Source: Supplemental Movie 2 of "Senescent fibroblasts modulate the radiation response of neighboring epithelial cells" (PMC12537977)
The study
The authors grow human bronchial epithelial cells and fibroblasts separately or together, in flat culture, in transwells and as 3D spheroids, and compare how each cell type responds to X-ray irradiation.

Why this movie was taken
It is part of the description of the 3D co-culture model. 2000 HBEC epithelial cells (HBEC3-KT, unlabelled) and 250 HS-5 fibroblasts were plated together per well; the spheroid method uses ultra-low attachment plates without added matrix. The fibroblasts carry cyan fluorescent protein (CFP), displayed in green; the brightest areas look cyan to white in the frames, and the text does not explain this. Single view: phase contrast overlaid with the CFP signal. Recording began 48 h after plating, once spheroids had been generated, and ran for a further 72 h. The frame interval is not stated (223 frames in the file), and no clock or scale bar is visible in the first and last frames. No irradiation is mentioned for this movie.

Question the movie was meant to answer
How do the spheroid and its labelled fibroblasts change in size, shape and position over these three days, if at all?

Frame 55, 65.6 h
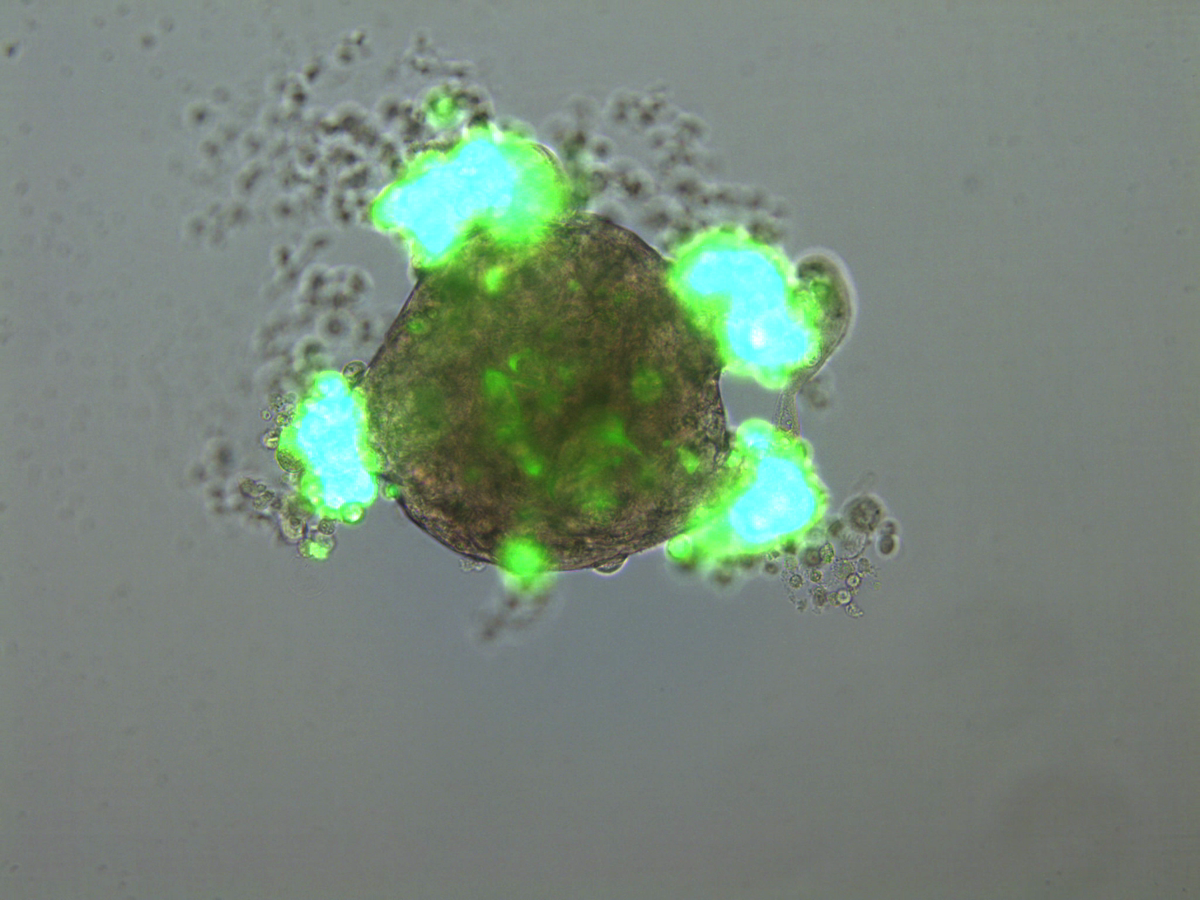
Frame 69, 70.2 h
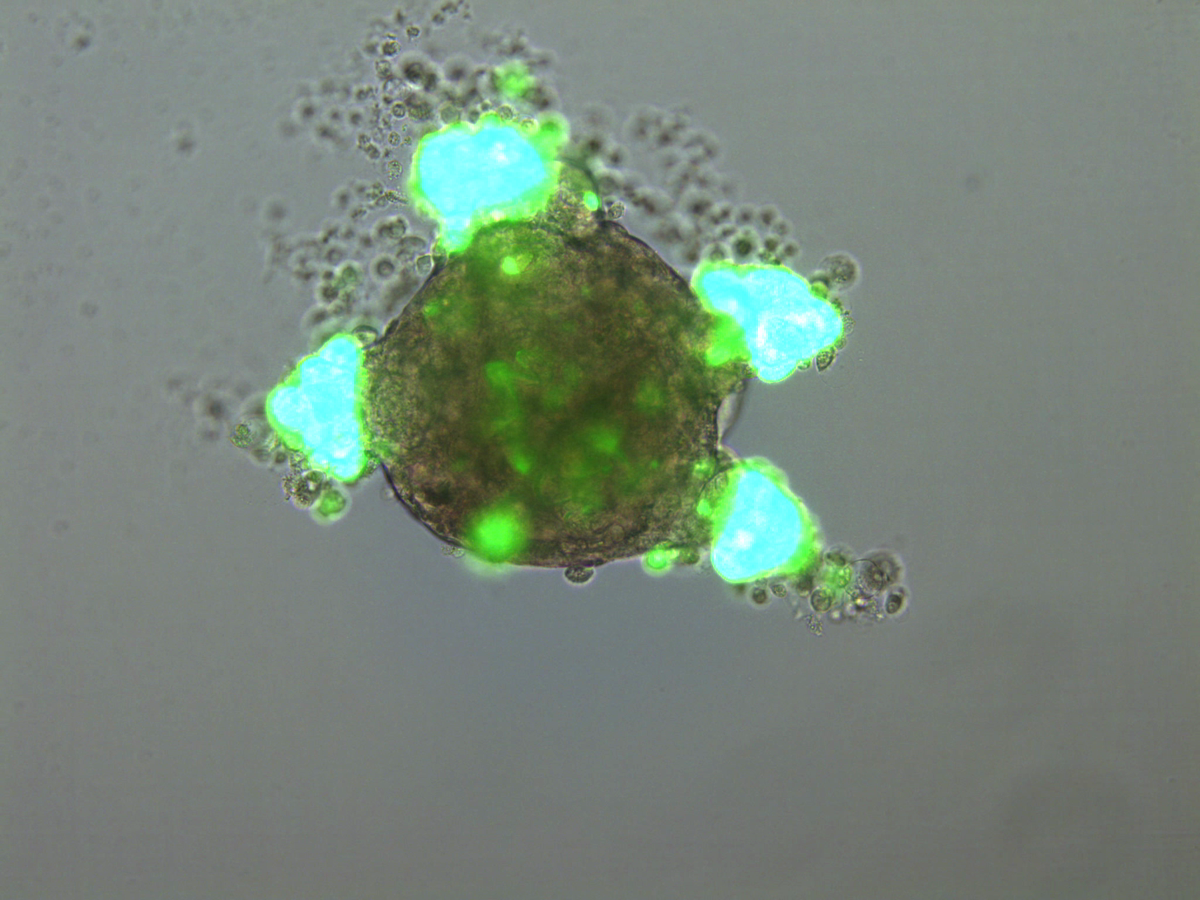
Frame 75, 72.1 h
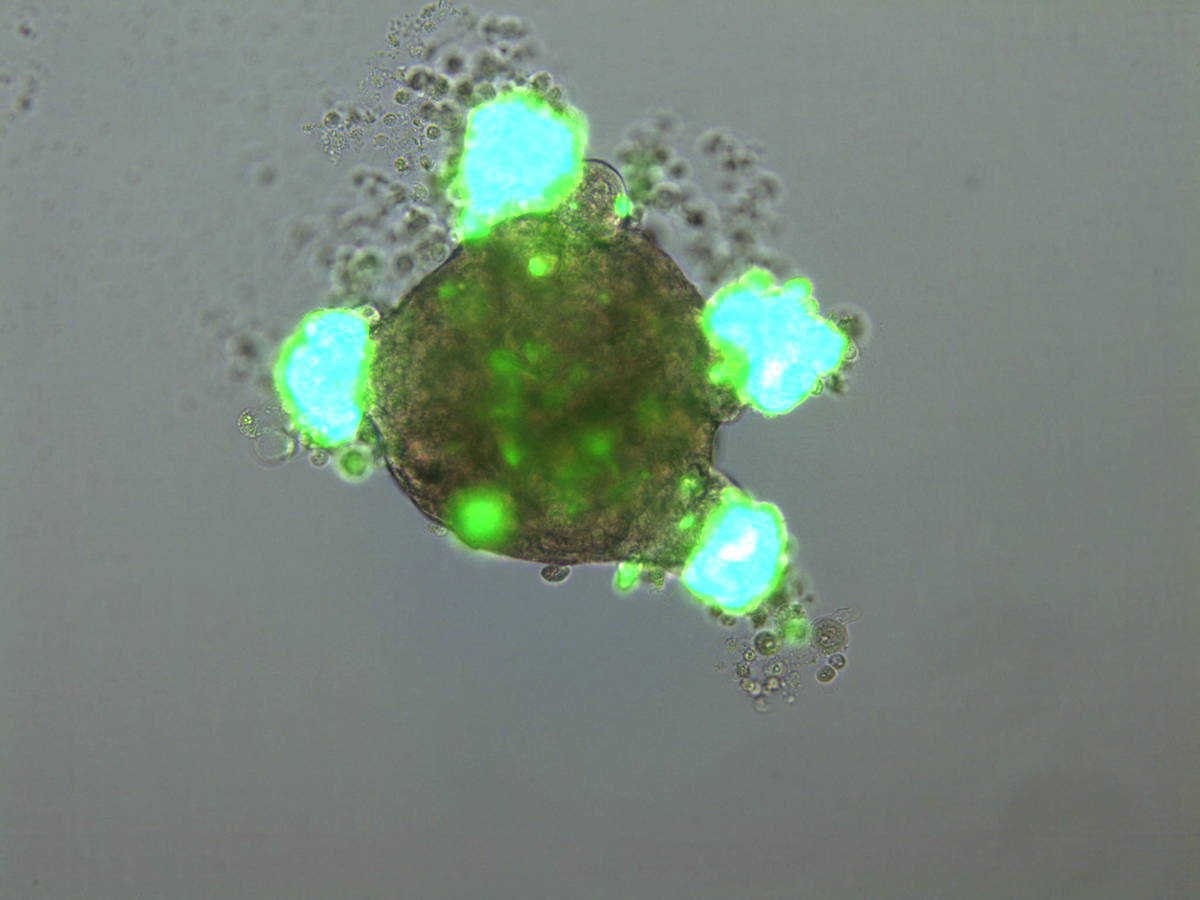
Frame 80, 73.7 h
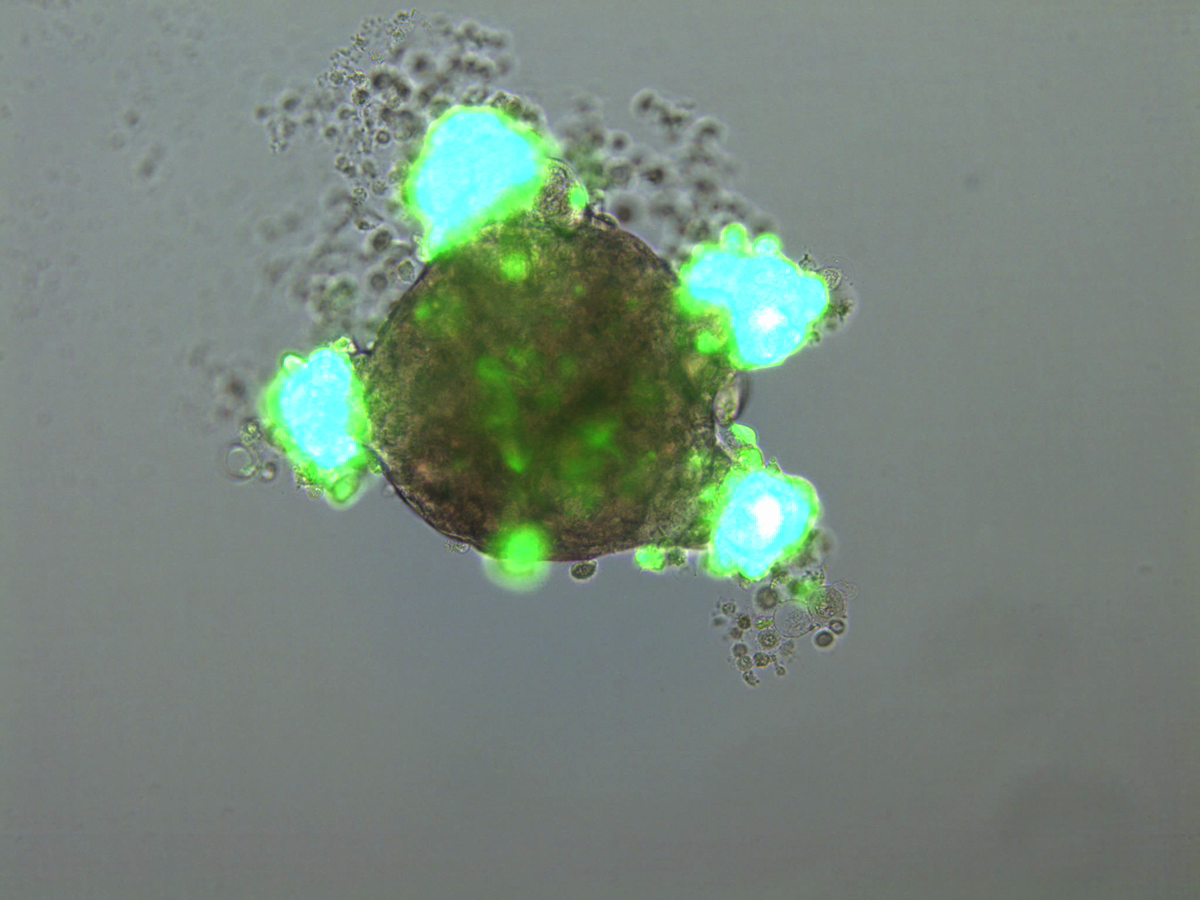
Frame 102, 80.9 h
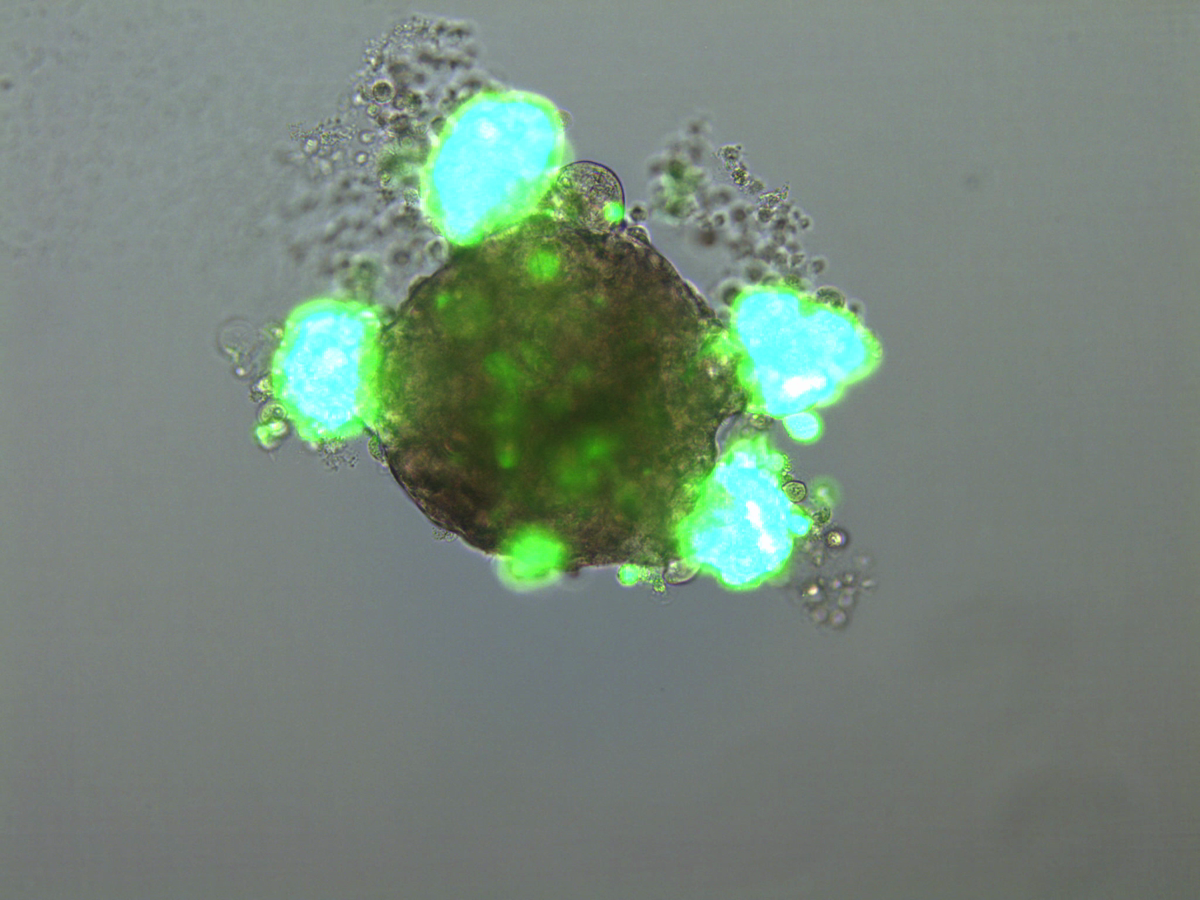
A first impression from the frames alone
A captured unlabelled ball passes round a fibroblast clump and apparently rejoins the epithelium. Seen: an unlabelled ball on the outer side of the largest clump slides round its flank from about 61 h and is nearly hidden by 65.6 h. Granular unlabelled tissue then emerges from 66.2 h where that path meets the core, forms a dome by 72 h and flattens into a shoulder by 107 h. Inference: epithelial cells sorted back through or over a fibroblast mass, which would be a local, directional test of differential adhesion. CFP hid part of the route, so the dome may instead be core tissue pulled or swollen outward.

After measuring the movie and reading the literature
Stray cell ball probably rejoins the epithelial core
In one filmed lung spheroid, one unlabelled ball of cells on the outside of a fibroblast clump (one of two such balls followed) appears to move down the clump's side and settle on and merge with the epithelial core, although about two hours of its route cannot be traced by measurement.

At 48 h the spheroid is a dark core, taken to be epithelium, ringed by CFP fibroblast clumps. One unlabelled ball is drawn onto the upper clump in the first hours and by 59 h sits on its outer face. The first reader saw it slide under the CFP and a granular dome appear where clump meets core, and guessed they were one object.

The main limit comes first. The red channel is mostly phase contrast, with some CFP leak, so tissue can be seen through the fluorescence. Tested against arcs placed elsewhere, the ball's rim stands out in 9 of 11 frames from 62.9 to 66.2 h and in 10 of 12 from 68.8 to 72.3 h, but in 0 of 7 between 66.5 and 68.4 h. Automatic tracking also failed. Across that gap the link is read by eye, helped by the short distance, about 18 px between hand-fitted centres, and by granular tissue visible at the rim's foot before the gap. I put ball = dome at 0.78.

That the dome was added on top of the core is better shown. The core's dark surface continues beneath it, and at 77-90 h it is a nearly closed whorled sphere resting on the core; by 93-107 h the boundary beneath has gone, though a rounded bump remains at 120 h. Fusion is the inference.

The cause is untested. The destination fits like-with-like adhesion. Most of the ball's swing round the clump came before the clump's main reorientation, but rolling in depth or rotation of the whole spheroid is not excluded. The count is small: 1 of 2 outer balls rejoined, the other separated and disappeared, and Movie 1 shows no case. Epithelial identity rests on absent CFP and appearance.

The source paper uses Movie 2 for growth only; Figs 3, 4, S7, S8 and S10 and the text searched do not report the event. The nearest paper opened, PMC7387529, suggests epithelial cells migrate over mesenchymal layers during spheroid fusion; fusion of like cores (PMC7788919) and epithelial clearance from stromal seams (PMC5595299) are also known. What remains new is a single filmed case of a preformed ball going past a fibroblast clump to the core.

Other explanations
1. Dome is core tissue pulled or swollen outward. For: rim untraceable at frames 58-64. Against: core edge continuous beneath the dome, nearly closed sphere at 77-90 h. About 0.12.
2. Clump or whole spheroid rolls and carries the ball (compatible with ball = dome). For: clump shifts and reorients, mainly frames 66-76; core rotation was not measured reliably. Against: over frames 46-58 the clump's long axis stays within -72 to -61 degrees while the bearing swings about 50 degrees. Roll in depth untested. About 0.35 as a contributor.
3. Growth of the small unlabelled sphere at the clump-core corner (frames 24, 48-50). Against: about 25-30 px across, too small to become about 80 px within about 8 h by growth. For: it sits exactly where the granular tissue first shows, and could be a bridge. About 0.06.
4. Focus or stage jump alone: these occur, but cannot make a lasting sphere. About 0.02.
5. Ball is CFP-negative fibroblasts or dead cells: it merges with the core, not the clump, and has a smooth rim like the core; no marker. About 0.13.

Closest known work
Nearest: PMC7387529 (opened, passages): fusion of epithelial (RPE) and mesenchymal spheroids; authors suggest epithelial cells migrate over dense mesenchymal layers. Same: epithelial tissue over a mesenchymal mass and spheroid fusion. Differs: paired spheroids, no epithelial ball rejoining an epithelial core.
PMC7788919 (opened, passages): E-cadherin-positive cores fuse when mixed spheroids collide. Same: like fuses with like. Differs: stem cells, engineered cadherin loss.
PMC5595299 (opened, passages): keratinocytes coating stromal spheroids leave the seam and end on the outside as spheroids fuse. Same: epithelium relocates over a stromal mass. Differs: a cell coating, not a ball, and no epithelial core.
PMC10869726 (opened, passages): fibroblasts and cancer cells self-sort into single-type spheroids. Same segregation, no rejoining in the passages read.
PMC8097322 (opened, passages): airway organoids fuse without matrix. Same last step, no fibroblasts.
PMC13684131: search abstract only, not opened.
Left as new: one observed case of a preformed unlabelled ball going past a fibroblast clump to the core.

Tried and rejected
Automatic circle tracking and kymograph failed. Core rotation unreliable. Rim test: supports the rim before and after, not at frames 58-64, so my earlier statement that the rim is followed nearly frame by frame is withdrawn. Movie 1 resampled in red: no repeat. Literature searches (36 returned nothing relevant) gave no paper describing this exact event; with search limited to openly licensed titles and abstracts, absence is weak evidence.

